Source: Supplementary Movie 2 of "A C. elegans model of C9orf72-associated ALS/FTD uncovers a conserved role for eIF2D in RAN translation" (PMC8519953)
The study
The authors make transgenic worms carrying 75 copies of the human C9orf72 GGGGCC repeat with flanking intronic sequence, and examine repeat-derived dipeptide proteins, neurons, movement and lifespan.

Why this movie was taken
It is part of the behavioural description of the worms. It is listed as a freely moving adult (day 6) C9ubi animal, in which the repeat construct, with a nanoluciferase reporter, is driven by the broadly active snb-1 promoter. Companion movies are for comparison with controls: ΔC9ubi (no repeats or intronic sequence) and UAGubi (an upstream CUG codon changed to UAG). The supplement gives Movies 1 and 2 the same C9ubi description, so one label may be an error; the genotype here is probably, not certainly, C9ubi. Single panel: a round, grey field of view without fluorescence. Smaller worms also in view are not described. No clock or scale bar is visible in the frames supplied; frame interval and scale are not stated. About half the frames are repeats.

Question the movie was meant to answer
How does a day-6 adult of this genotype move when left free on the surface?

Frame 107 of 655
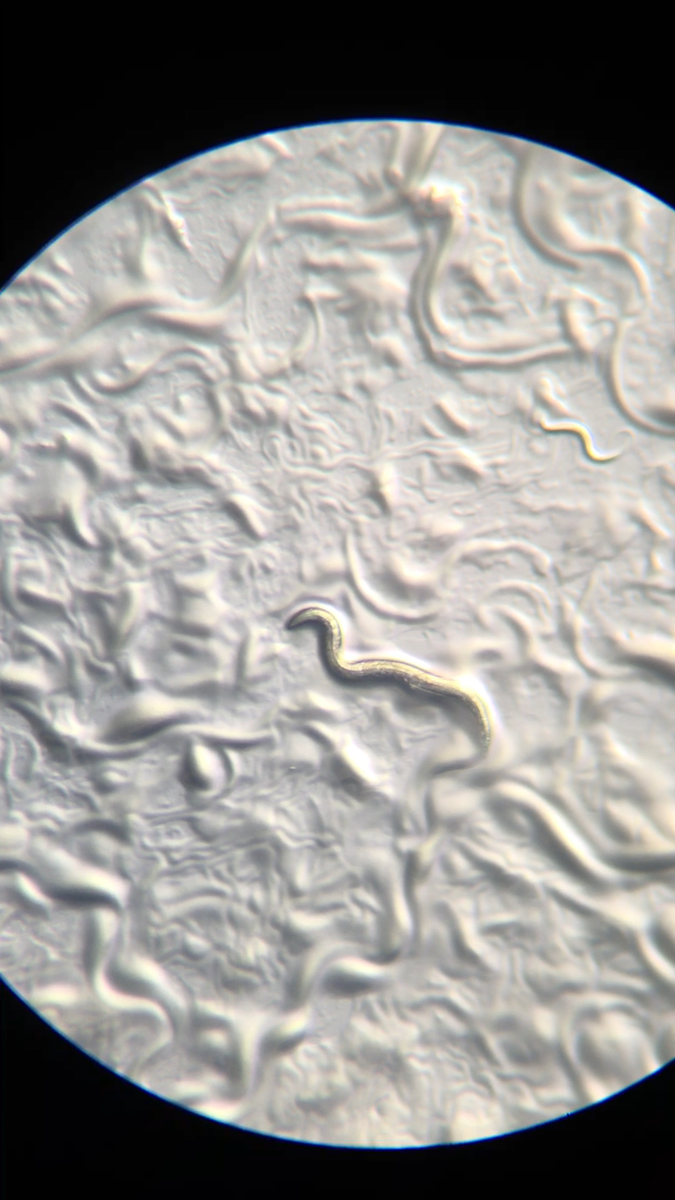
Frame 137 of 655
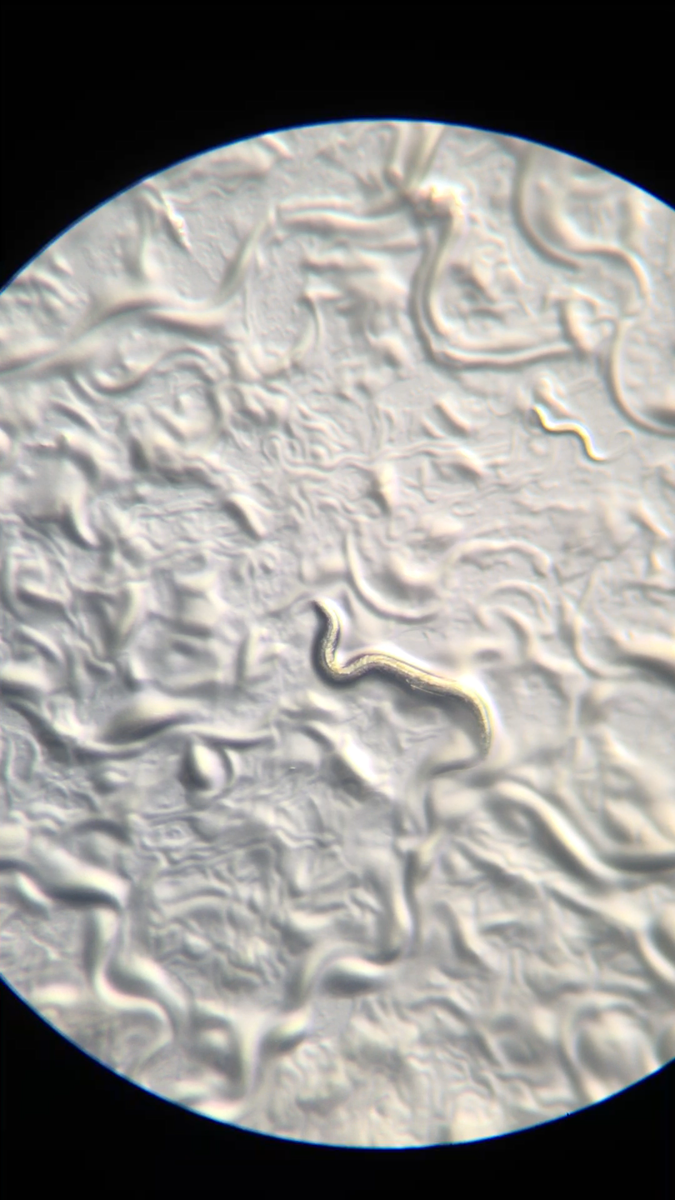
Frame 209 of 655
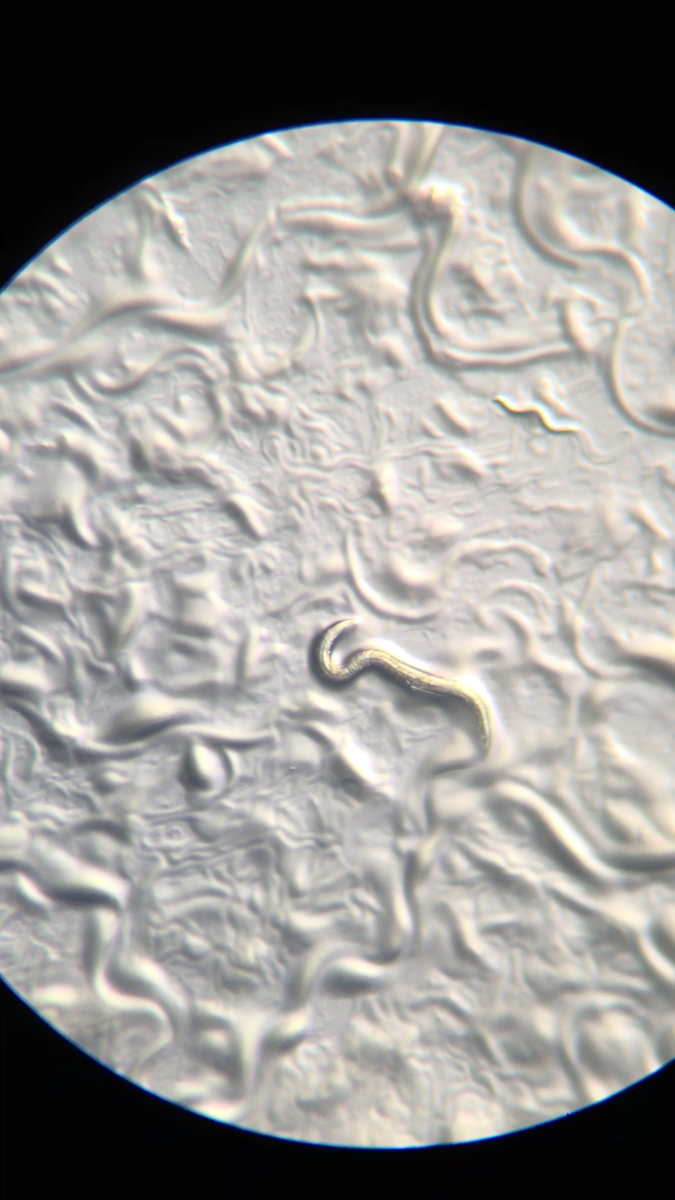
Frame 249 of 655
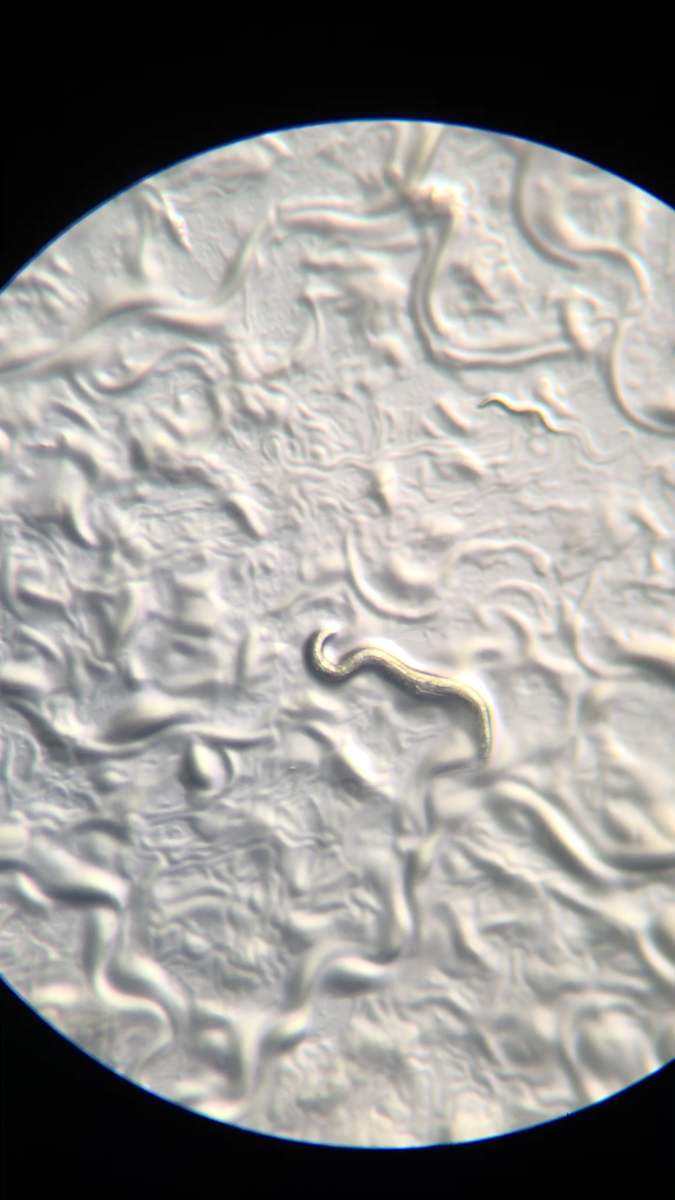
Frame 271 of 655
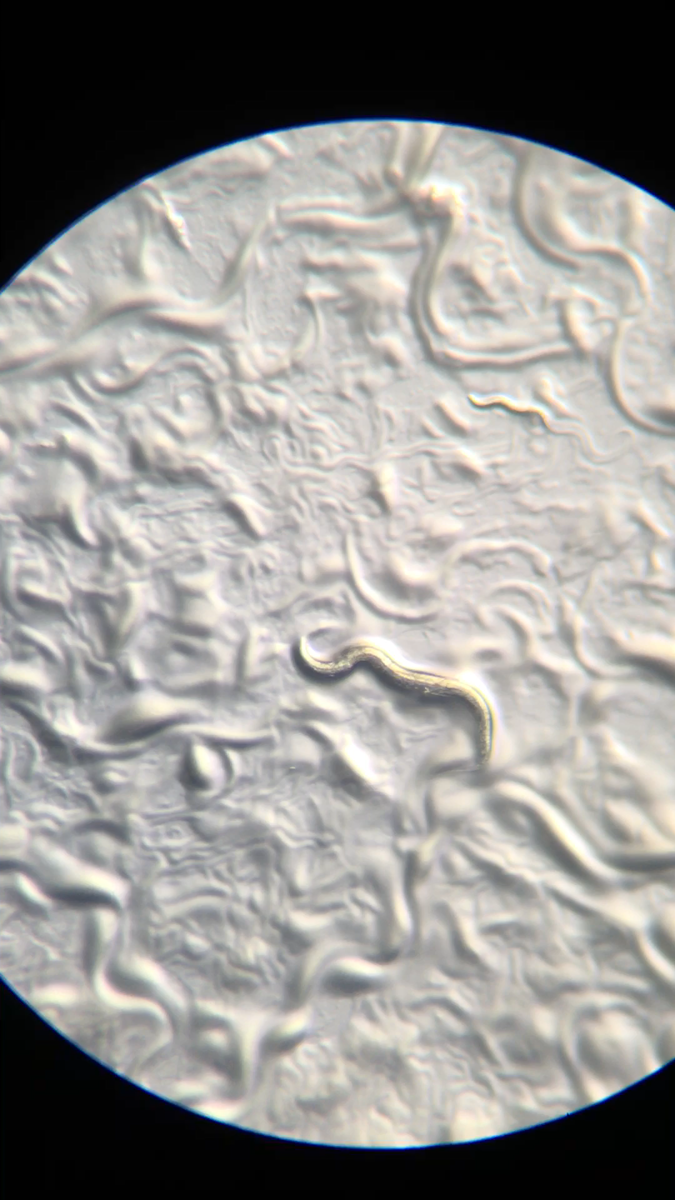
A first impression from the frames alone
Mid-body may create a bend during backing and erase it during forward drive, instead of passing it to the tail. In the early frames, the trunk behind the neck trough is one long, shallow arc on one side. During the apparent reversal, the front of that arc becomes a separate crest moving headward, and an opposite trough appears behind it by about 271-287, while the rear keeps its curvature. During the later forward phase this trough flattens, and by about 567-655 crest and rear are again joined by a nearly straight or gently same-sided trunk. So the trough seems to arise and vanish near mid-body without being seen to come from or reach the tail. Ordinary reversal waves start posteriorly and forward waves run to the tail. The notes describe bends passing along the front but not this birth and loss. Possible causes are a local A-type motor-neuron rhythm, failed proprioceptive hand-over, or a rear held by its groove; the repeats need not be involved.

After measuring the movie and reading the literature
Mid-body bend slides headward, then back
In this one slow worm, a faint bend just behind the middle of the body slides headward and deepens while the animal backs up slightly, then returns and fades as it moves forward, while the rear keeps its main bend; the bend is never actually created or erased on screen.

A crawling worm carries a train of bends: toward the tail going forward, toward the head backing. The first reader proposed that this slow worm makes a bend near mid-body while backing and erases it there while going forward. Half of that is right.

What cannot be tested comes first. Neither companion movie contains a reversal, both surfaces are smoother, the genotype label is uncertain and no neuron was imaged. Everything below is one animal and one partial cycle.

I traced the midline in 326 frames and mapped curvature along the body. The main event is clear in raw frames. Behind the neck crest, an opposite trough deepens from 4 degrees at frame 107 to 64-65 degrees at frames 359-395, then falls to 13 degrees by frame 651. Its centre moves from 0.62 to 0.35 of body length and back to 0.55. It does not come from the tail or reach it.

But it is not born or lost. It is present in 326 of 326 traced frames. Before the backing it is weak and steady, and a separate measurement on the dark cuticle line finds the same opposite-signed stretch in 10 of 10 early and 3 of 3 late frames. Against this, the heaviest smoothing nearly removes the early trough, so its exact depth is uncertain.

The map therefore shows one wave shifted headward and returned. Its depth at the same body position is similar in both directions in three of the four position bins that hold both phases; nearest the mark it differs, 23 versus 15 degrees. I infer bending that is strong in front and weak behind.

The body is not merely sliding through a groove: the mid-body mark slips 24 px tailward, while the trough moves about 50 px headward in the picture. The rear bend stays nearly in place, as a lodged rear would, yet it is not inert: its angle rises from about 61 to 90 degrees and the tail end reverses curvature.

The paper reports slower movement and altered curvature, but the figures viewed give summary features, without a curvature map, and several hip and tail rates are higher in the repeat worms, not lower. The nearest known result is that removing posterior A-type motor neurons makes reversal bending start ahead of the removed region (PMC5780044). Neither a local oscillator nor failed hand-over is tested here.

Verdict: a real movement, wrongly described as birth and loss; most likely a small reversal with a quiet rear.

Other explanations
1) True birth and loss at mid-body (first reader). For: about 13-fold growth (5 to 65 deg), no visible tail origin, early trough nearly gone at heaviest smoothing. Against: present in 326 of 326 frames, and on the cuticle line in 10 of 10 early and 3 of 3 late frames. What remains is growth in place of a faint bend. About 6%.
2) Rear held by groove or rough surface. For: rear bend stays nearly in place. Against complete clamping: tail-end curvature changes sign, rear angle grows. Missing test: same animal on a smooth surface. About 40% as a contributor, compatible with the best explanation.
3) Local A-type oscillator or failed proprioceptive hand-over. No direct evidence either way; needs neuronal imaging. About 10% as main cause.
4) Effect of the repeat. Genotype label uncertain, one animal, no reversing control. About 10%, cannot tell; the paper's day-2 hip and tail curvature rates are higher in C9ubi, not lower.
5) Pure passive sliding along a fixed track: rejected for the front; trough moves about 50 px headward in the picture while the mark moves 24 px tailward.
6) Tracing, splice or repeated-frame artefact: large shape changes are plain in raw frames. About 2%.

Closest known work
Nearest: PMC5780044 (opened, keyword passages). Wild-type reversals run tail to head; after posterior A-type motor neurons are removed, bending 'initiated and propagated from body segments anterior to ablated areas'; mid-body removal uncouples head and tail. Same: headward wave travel ahead of a quiet rear. Differs: deliberate ablation there, unmanipulated rear here, one partial cycle, no neurons imaged, origin not shown. Left as new: only the single-animal description of a bend carried headward and back over about 0.27 L, with no matching wave crossing the rear.
PMC5780042 (opened, keyword passages): several sections of the forward circuit can oscillate independently, including when mechanical load differs along the body. Differs: two-frequency motion, not a wave that advances and retreats.
PMC8519953 (source, opened in passages): curvature defects, not this.
PMC8560089, PMC6173582, PMC10163325: search openings only, not opened.

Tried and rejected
Automatic template tracking of the mid-body mark jumped between features around frames 209-249 and was replaced by reading it in 16 frames. Colour-threshold tracing of the companion movies covered under half of the body and was discarded; background subtraction replaced it, with jitter in Movie 3. A search for a reversal in the companion movies found none. Heaviest smoothing cuts the early trough to about 1 degree. Head curvature rests mainly on hand guides and is not used in the argument.

